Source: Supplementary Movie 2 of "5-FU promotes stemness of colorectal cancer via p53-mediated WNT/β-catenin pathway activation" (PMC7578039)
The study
The authors treat colorectal cancer models, including mouse tumour organoids, cell lines, xenografts and patient-derived organoids and cells, with the chemotherapy drug 5-FU, and examine cancer stem cells and Wnt/β-catenin signalling in the tumour cells.

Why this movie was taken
It belongs to a time course of Lgr5 expression. It films tumour organoids grown in Matrigel from small intestinal tumours of Apc Min/+ /Lgr5 EGFP mice, during 48 h of 5-FU treatment (1.5 µg/ml in the matching figure). Supplementary Movie 1 is the untreated control. Green is GFP reporting Lgr5, used here as a cancer stem cell marker; it is overlaid on a grey image that appears to be transmitted light. Single panel. No clock or scale bar is visible in the first and last frames; the frame interval and the microscope used for the movie are not stated. The file repeats many frames (about 124 distinct out of 2180).

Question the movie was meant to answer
Does the Lgr5 (GFP) signal in tumour organoids change over 48 h of 5-FU treatment, and if so when and where, and what happens to organoid size?

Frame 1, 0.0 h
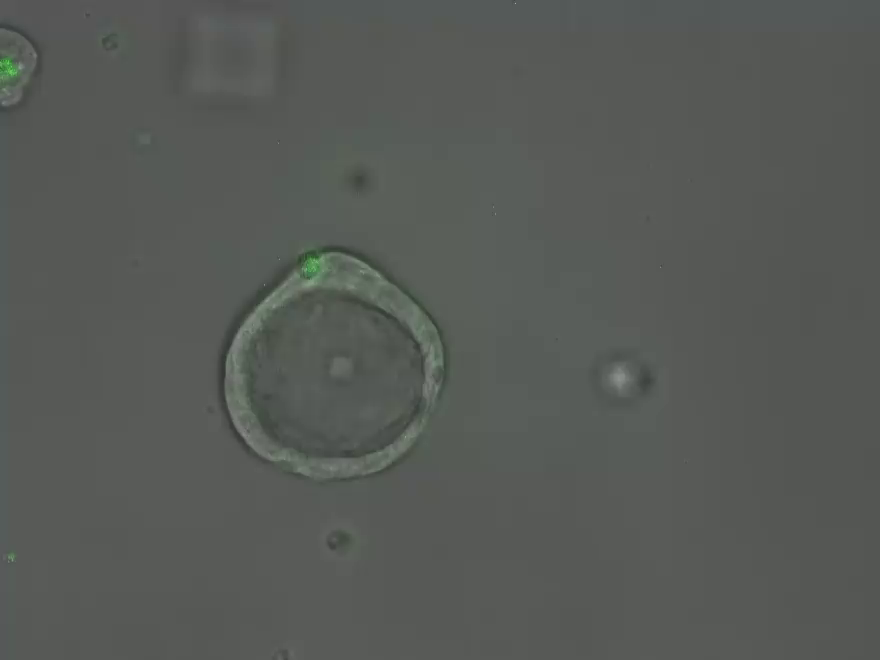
Each organoid is a tumour epithelium growing as a closed cyst: a wall of cells around a fluid-filled lumen, with the cells' bases toward the Matrigel. In Apc Min/+ tumours the remaining Apc copy is usually lost, so β-catenin escapes destruction and drives Wnt target genes without needing a Wnt signal. Lgr5 is one of those targets, so GFP reports cells in a stem-like, high-Wnt state. GFP is long-lived, and the commonly used Lgr5-GFP knock-in is weak and silenced in patches [PMC4175542], so a dim cell is not necessarily Lgr5-negative.

5-FU blocks thymidylate synthase and is misincorporated into RNA and DNA, hitting cycling cells hardest. The test is whether the Lgr5-high state is lost with them, survives or is induced.

At the start, the main organoid looks intact, with a smooth, continuous wall and a largely clear lumen, which suggests a sealed epithelium holding fluid under pressure. Its wall thickens on one side, perhaps where cells are crowded or the cyst is cut obliquely. The wall itself has GFP close to background. The one bright spot is a small, round, granular body at the outer edge of the thick side, partly outside the wall's contour, so it may be a dead or autofluorescent body stuck to the cyst; an Lgr5-high wall cell is possible. A smaller neighbour, partly in view, carries another GFP-positive cluster.

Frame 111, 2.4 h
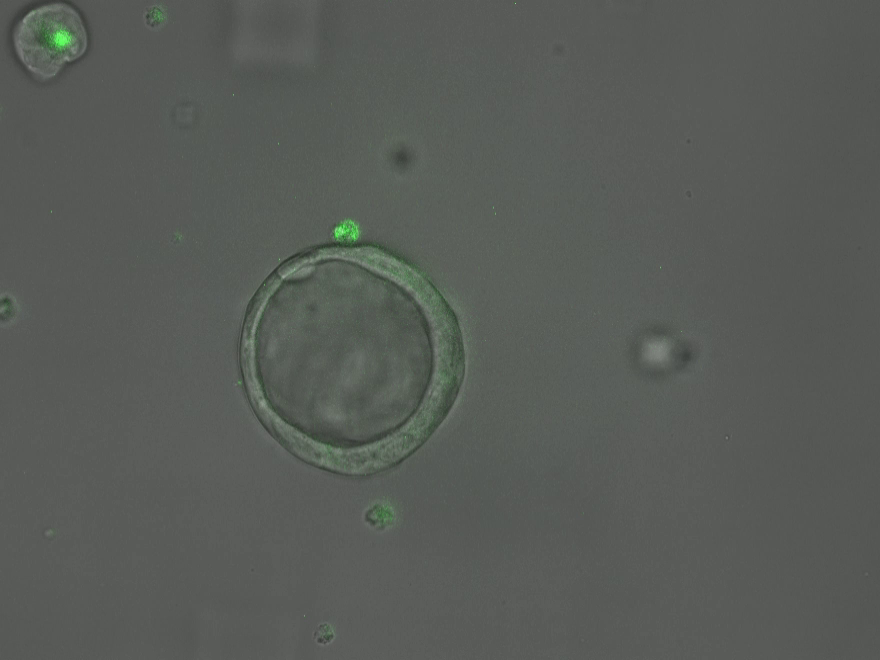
The tumour epithelium is still intact and sealed, and the cyst has barely changed in size. That is expected this early, since most 5-FU damage builds up as cells pass through S phase. The wall itself is on the move: its thick sector shifts from one flank, over the top, to the opposite flank between 0.8 and 2.4 h. The cyst is probably rotating, clockwise as viewed, as epithelial cysts in Matrigel are known to do when their cells crawl together along the matrix, although tilting through focus could add to this.

The bright spot does not travel with the wall. By 0.8 h it lies clear of it, outside, as a granular body, so it is more likely a dead cell or autofluorescent debris than an Lgr5-high wall cell. Similar glowing bodies are scattered in the gel. The neighbour's signal lies deep inside and keeps changing shape, so it could be shed material in a lumen. Faint wall GFP fluctuates, strongest where the wall is thick, with no clear Lgr5 induction.

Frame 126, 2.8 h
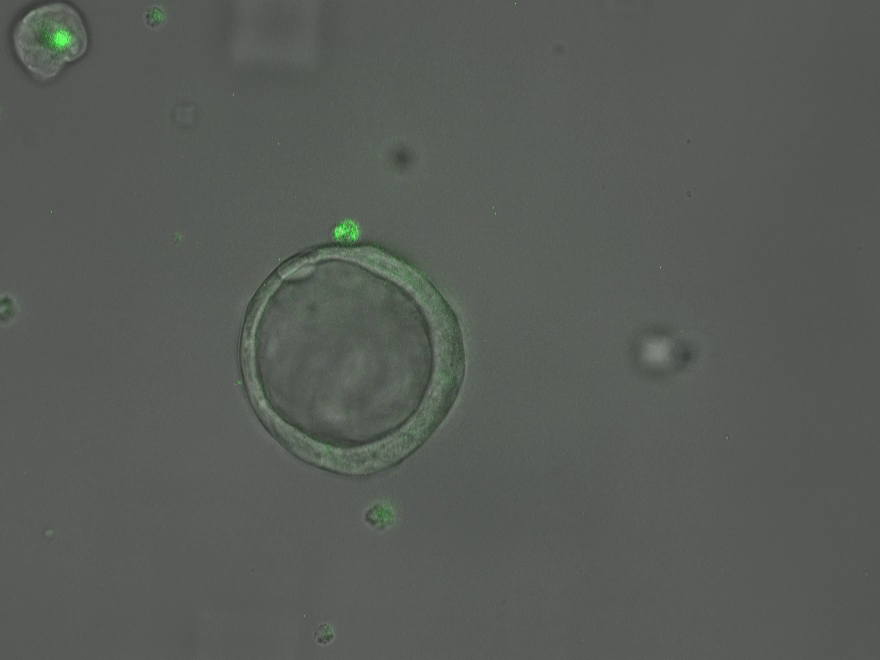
The tumour epithelium shows no clear change over this interval. Its wall is continuous, the lumen is still open and the cyst keeps its diameter, so the epithelial seal and fluid pressure appear to be holding. Wall GFP stays faint and slightly stronger in the thick sector, giving no evidence of Lgr5 induction or loss. The granular bodies outside hold their positions.

The wall also shows no rotation. The thick sector stays on the same flank, and a small clear bulge on the lumen side of the thinner wall, possibly a rounding cell or a bleb, has not moved with respect to the bodies outside. Because this file repeats frames, the stillness may be partly or wholly a repeated image, so it does not show that the cells have stopped crawling or rule out the earlier rotation. Nor does it say anything about whether 5-FU has begun to damage cycling cells, since replication stress would not yet have to alter the shape of the wall.

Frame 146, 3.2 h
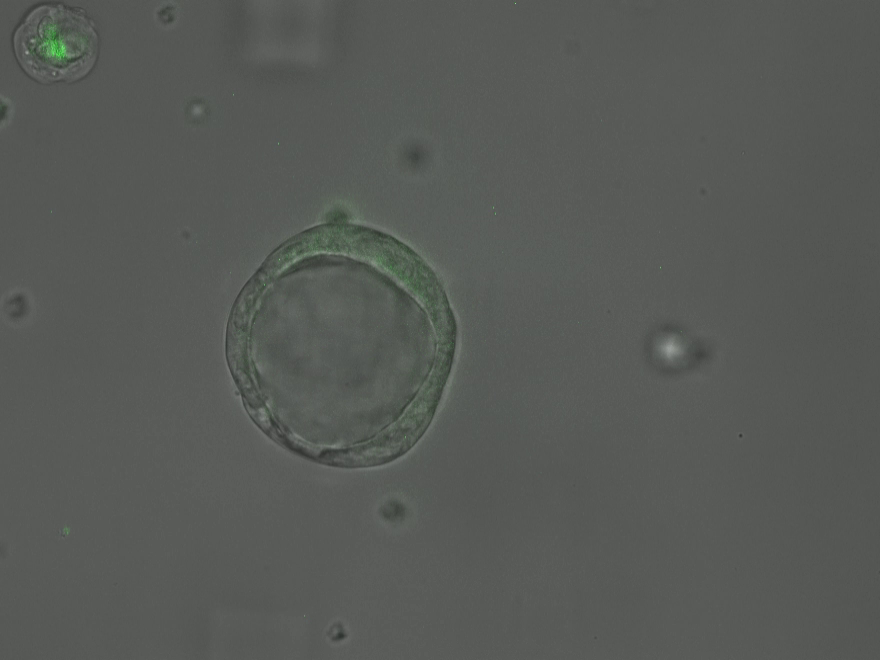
The tumour epithelium is still sealed, with an open lumen and nearly unchanged diameter, but its wall is rearranging again, so the stillness I described at 2.8 h was probably a repeated image. The thick sector moves from the flank to the top and upper flank, while the lumen-side bulge disappears. Further round, the thin wall becomes uneven, with small clear gaps. Collective rotation could explain this, but I cannot follow any one cell. The outside bodies blur, so a different section through the cyst may contribute; the gaps could be loosening cells or vacuoles, and are not yet evidence of 5-FU damage.

Lgr5-GFP in the wall almost vanishes, then returns faintly in the thick sector. The outside bodies dim at the first step too, pointing to focus or exposure rather than reporter loss and re-induction. In the neighbour, the compact GFP signal now spreads around folded internal outlines, consistent with shed material in a narrow lumen or with positive cells bordering it.

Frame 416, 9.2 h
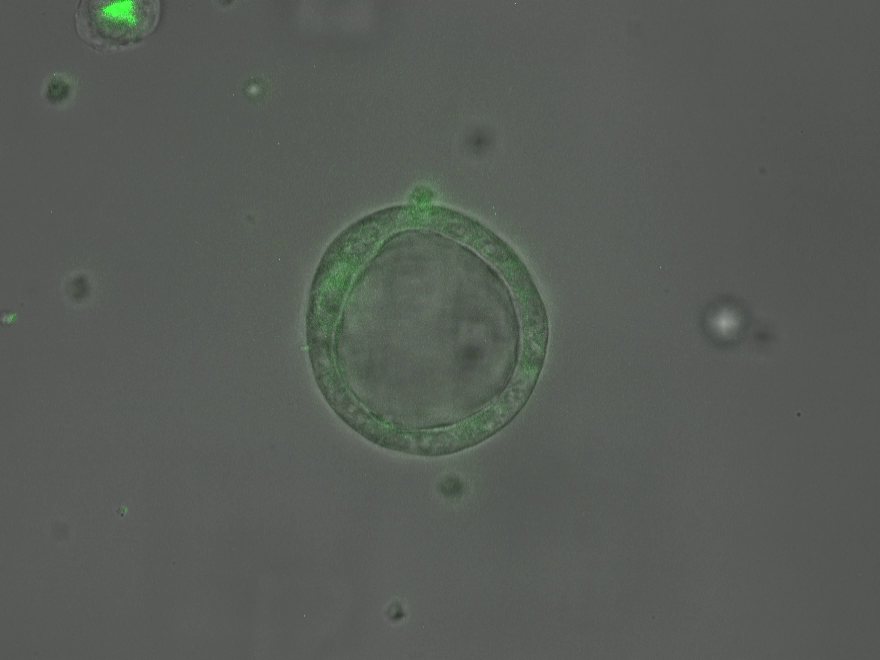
The tumour epithelium is holding its seal and has probably gained some tissue. The lumen keeps its width, but the wall, thinnest around 4.2 h, is thicker and more even by 9.2 h, so the cyst is only about 4% wider. The cells may be growing taller or more crowded, as cells stalled in S phase by 5-FU can keep enlarging, although a more oblique section could look the same. The gaps at 3.2 h do not spread, which argues against early wall breakdown.

The thick sector changes sides almost hourly while bodies in the gel keep their arrangement, favouring continued rotation. One step can be followed: two clear, round profiles in the wall, with a dark lumenal body beside them, pass together from one flank at 7.2 h to the bottom at 7.6 h, about 60° clockwise as viewed. The wall and its adhering contents therefore turn as a unit, very fast. The profiles may be vacuoles or a dying cell, and they are out of section by 8.0 h; the dark body is probably shed material.

Faint Lgr5-GFP now reaches round most of the wall. The untreated control's wall brightens about as much over these hours, and a thicker wall holds more GFP, so Lgr5 induction by 5-FU remains only possible.

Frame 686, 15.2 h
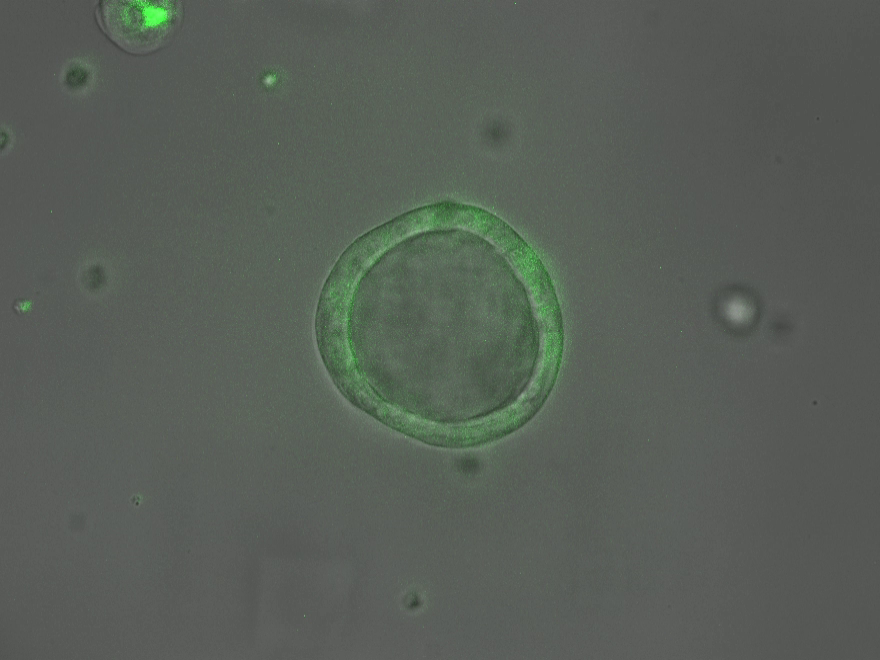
The tumour epithelium may be starting to raise Lgr5 expression. Wall GFP dips to a few small patches at 11.2-12.2 h, but the untreated control dips at the same time, so that fall belongs to the recording and not to the reporter. The signal then strengthens and spreads until it rings nearly the whole wall by 15.2 h. Up to about 12 h the control rises in step; after that its wall levels off while this one keeps brightening. Still, the lumen and gel look hazier and a small body elsewhere brightens, so stray light, focus or autofluorescence may contribute. If it is real, a ring-wide rise points to induction in many cells rather than expansion of one Lgr5-high clone; 5-FU stress may be adding to Wnt output already raised by Apc loss.

The epithelium remains sealed. It elongates at 11.2 h, with a notched, uneven wall, then rounds up at much the same size, so the wall is pliable and is not collapsing. The sheet turns clockwise as viewed: a lumenal body passes from one flank along the bottom to the other at 9.2-11.6 h, GFP patches follow in the same sense, and the turn slows from roughly 90° per hour to near a standstill by 14.4-15.2 h. At 14.2 h a small round body lies against the lumen side of the wall, perhaps a shed cell, but there is no widespread death.

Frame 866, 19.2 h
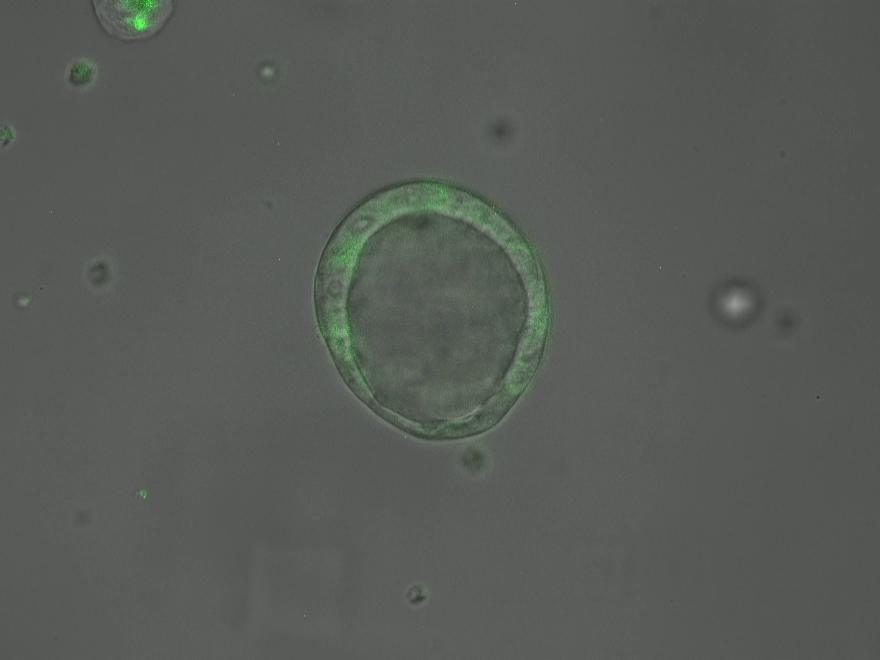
The tumour epithelium has reversed its rotation. A small lumenal body, probably a shed cell, passes down one flank from 16.6 to 17.9 h and along the lower wall after it, and GFP patches climb the opposite flank. Both turn counterclockwise as viewed, opposite to the direction before about 14 h, at some 30-50° per hour. The crawling cells have probably repolarised together.

Lgr5-GFP rings the wall until 18.6 h, slightly brighter than at 15.2 h, with the strongest patch changing place. It then fades to scattered patches at 19.2 h. GFP is too stable to vanish in about 40 min, the haze and some bodies in the gel dim together, and the untreated control dims at the same moment. This is therefore a change in recording conditions and does not count against induction. The patches that persist suggest that Lgr5 level varies among the wall cells.

The cyst alternates between round and oval at nearly constant size, so there is neither growth nor collapse. At 19.2 h the wall is thin at one end and holds small round profiles elsewhere. These may be vacuoles or rounding cells, perhaps early stress, though the sharper view could simply reveal them.

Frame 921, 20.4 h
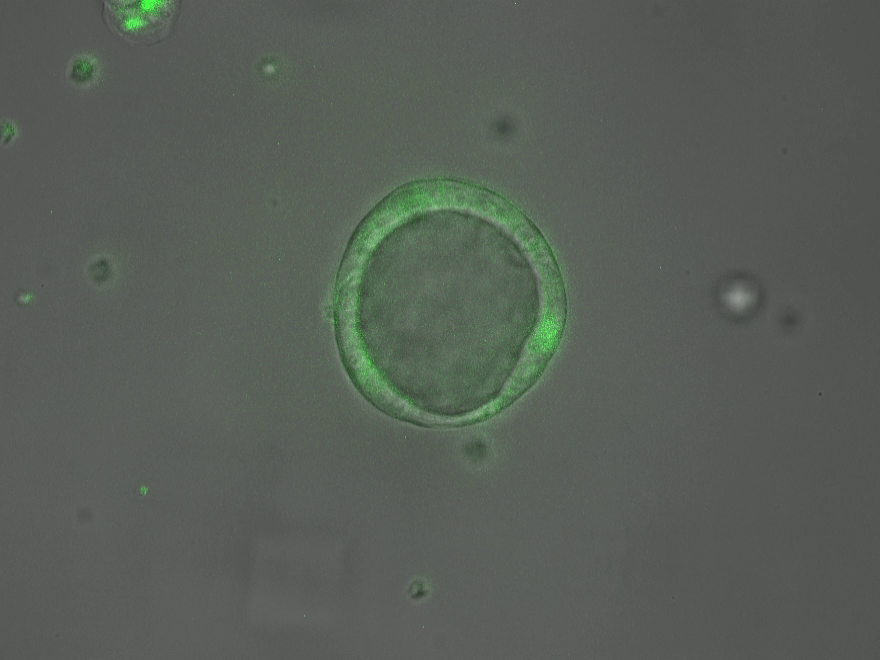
The tumour epithelium is bringing a group of higher-Lgr5 cells into the section, or possibly raising Lgr5 locally. A faint GFP patch on one flank strengthens from 19.6 h, becomes a thickened sector by 20.0 h and is the brightest part of the wall at 20.4 h. Faint GFP also rings the wall again, but the haze returns and bodies in the gel brighten, so exposure or focus probably explains much of that. The patch outshines its neighbours, supporting real differences among wall cells.

Patches on the two flanks both drift toward the thin end, while the one at the top slides to one side. A simple spin in the plane of view cannot do this, so my rotation reading needs an out-of-plane component or cells shifting within the wall.

The epithelium rounds up, perhaps a few percent smaller, and the thin end does not open. The round profiles have not multiplied, giving no sign of spreading 5-FU damage.

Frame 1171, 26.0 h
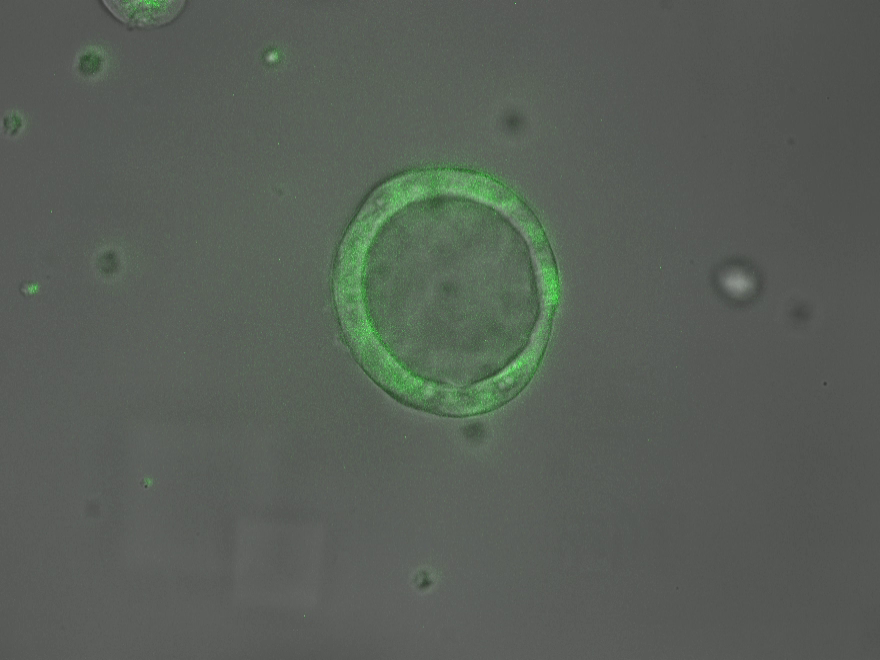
The tumour epithelium now keeps Lgr5-GFP around almost its whole wall, which again favours a modest rise in Lgr5 across many cells. From 20.4 to 26.0 h the ring does not collapse to patches as it did at 19.2 h. Bodies in the gel change in different directions, so a simple exposure shift fits less well. The haze persists, however, and a thicker wall adds signal. The neighbour looks dimmer by 26.0 h, but it has partly left the view.

Brighter patches keep changing place. Between 24.2 and 26.0 h the strongest appears at the lower left flank, then the bottom, then the opposite flank, as one Lgr5-high group carried by rotation would, though successive groups could look the same.

The cyst becomes oval at 24.2 h, then recovers. Its outer size is unchanged, but the lumen is slightly narrower and the thin end has filled in, with no sign of collapse. A faint dark body stays near the lumen centre from 21.4 h, possibly shed material out of focus.

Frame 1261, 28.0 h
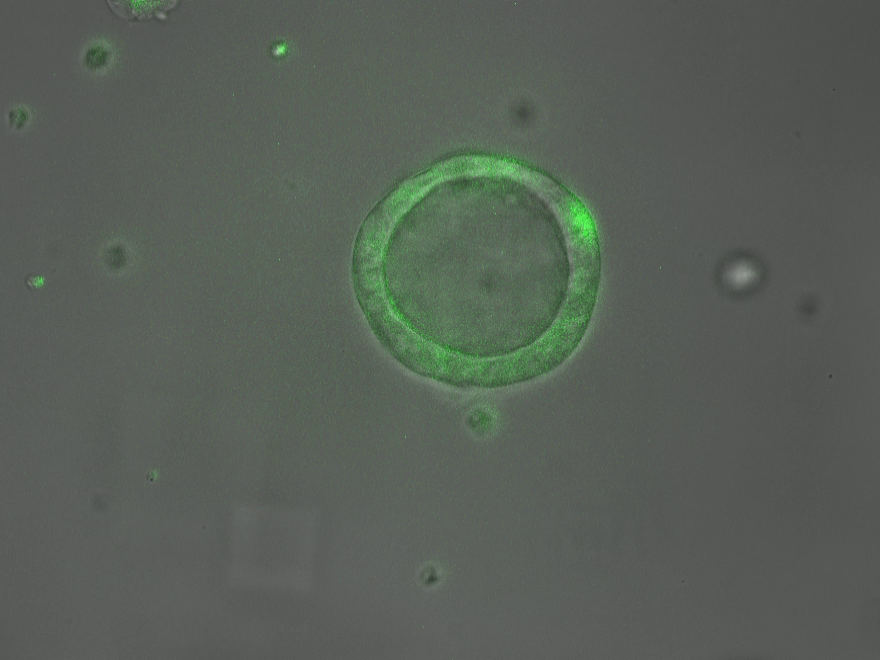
The tumour epithelium is rotating, and one group of Lgr5-high cells can be followed. Between 26.0 and 27.3 h its GFP patch climbs from the right flank to near the top of the ring, about a fifth of a turn, quickly at first and then more slowly. That continues the counterclockwise direction seen before 26.0 h. A second patch then appears on the right flank at 27.7 h and brightens as it moves up by 28.0 h, while another flashes at the upper left at 27.7 h. These probably come in from other planes, so brighter patches alone do not show new Lgr5 induction.

For most of the interval the thin wall stays on the right as the first patch leaves it, so thinness is not fixed to those cells.

The cyst rounds up at constant size and edges away from the body below, probably through collective crawling. It remains sealed. The neighbour's edge looks ragged in several frames, perhaps shedding or dying cells, but little of it is in view.

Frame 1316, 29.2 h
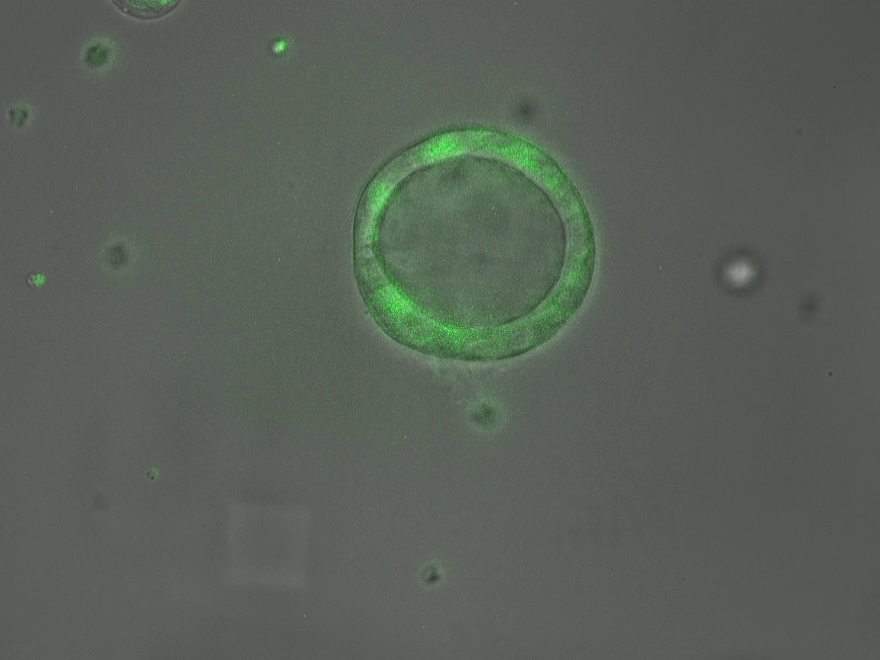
The tumour epithelium keeps rotating, and it now carries several Lgr5-high groups in its wall. The intense upper-right patch dims by 28.4 h. Two fainter patches on that side then travel together over the top, turning about 40° by 28.8 h and 20° more by 29.2 h. They keep roughly the same spacing and brighten on the way. A patch at the lower left brightens without following this turn, so rotation out of the section, or a change in focus, is probably involved. Bodies in the gel do not brighten, which argues against exposure, but brighter patches still do not establish new Lgr5 induction.

The cyst also moves away from the body below, mostly after 28.8 h, exposing wispy strands that may be matrix or shed material. Collective crawling could drive this. The wall dents at the upper left at 28.8 h and recovers, with size nearly constant and the seal intact. The neighbour's visible edge is smooth at 29.2 h, weakening my suggestion that its cells were dying.

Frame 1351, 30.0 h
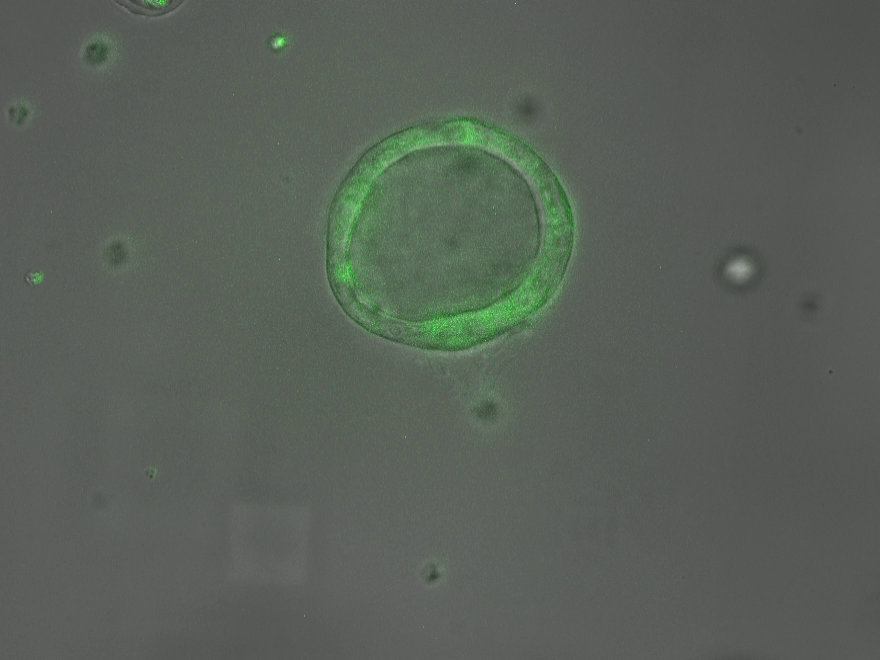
The tumour epithelium turns as a coherent sheet, the clearest evidence so far that its cells crawl together. After no change to 29.5 h, probably a repeated image, the Lgr5-high groups on the left flank sweep downward, about 20-30° by 29.6 h and as much again by 30.0 h. The lower-left group, which I said was not following the turn, now moves with them along the bottom toward the right. The patch at the top at 30.0 h sits where that rotation would not put it, so it may have come in from another plane.

The upper-left patch fades while the bottom one stays strong, and bodies in the gel barely change. Given the rotation, this fits cells entering or leaving the section better than switching of Lgr5.

The cyst also travels about a tenth of its diameter up and left, away from the strands below, perhaps because traction on the matrix is uneven. It is slightly angular at constant size. The lower-left wall is thinner, with a small round profile and a doubled lumenal edge, possibly a vacuole or loosening cells, but it is unbroken.

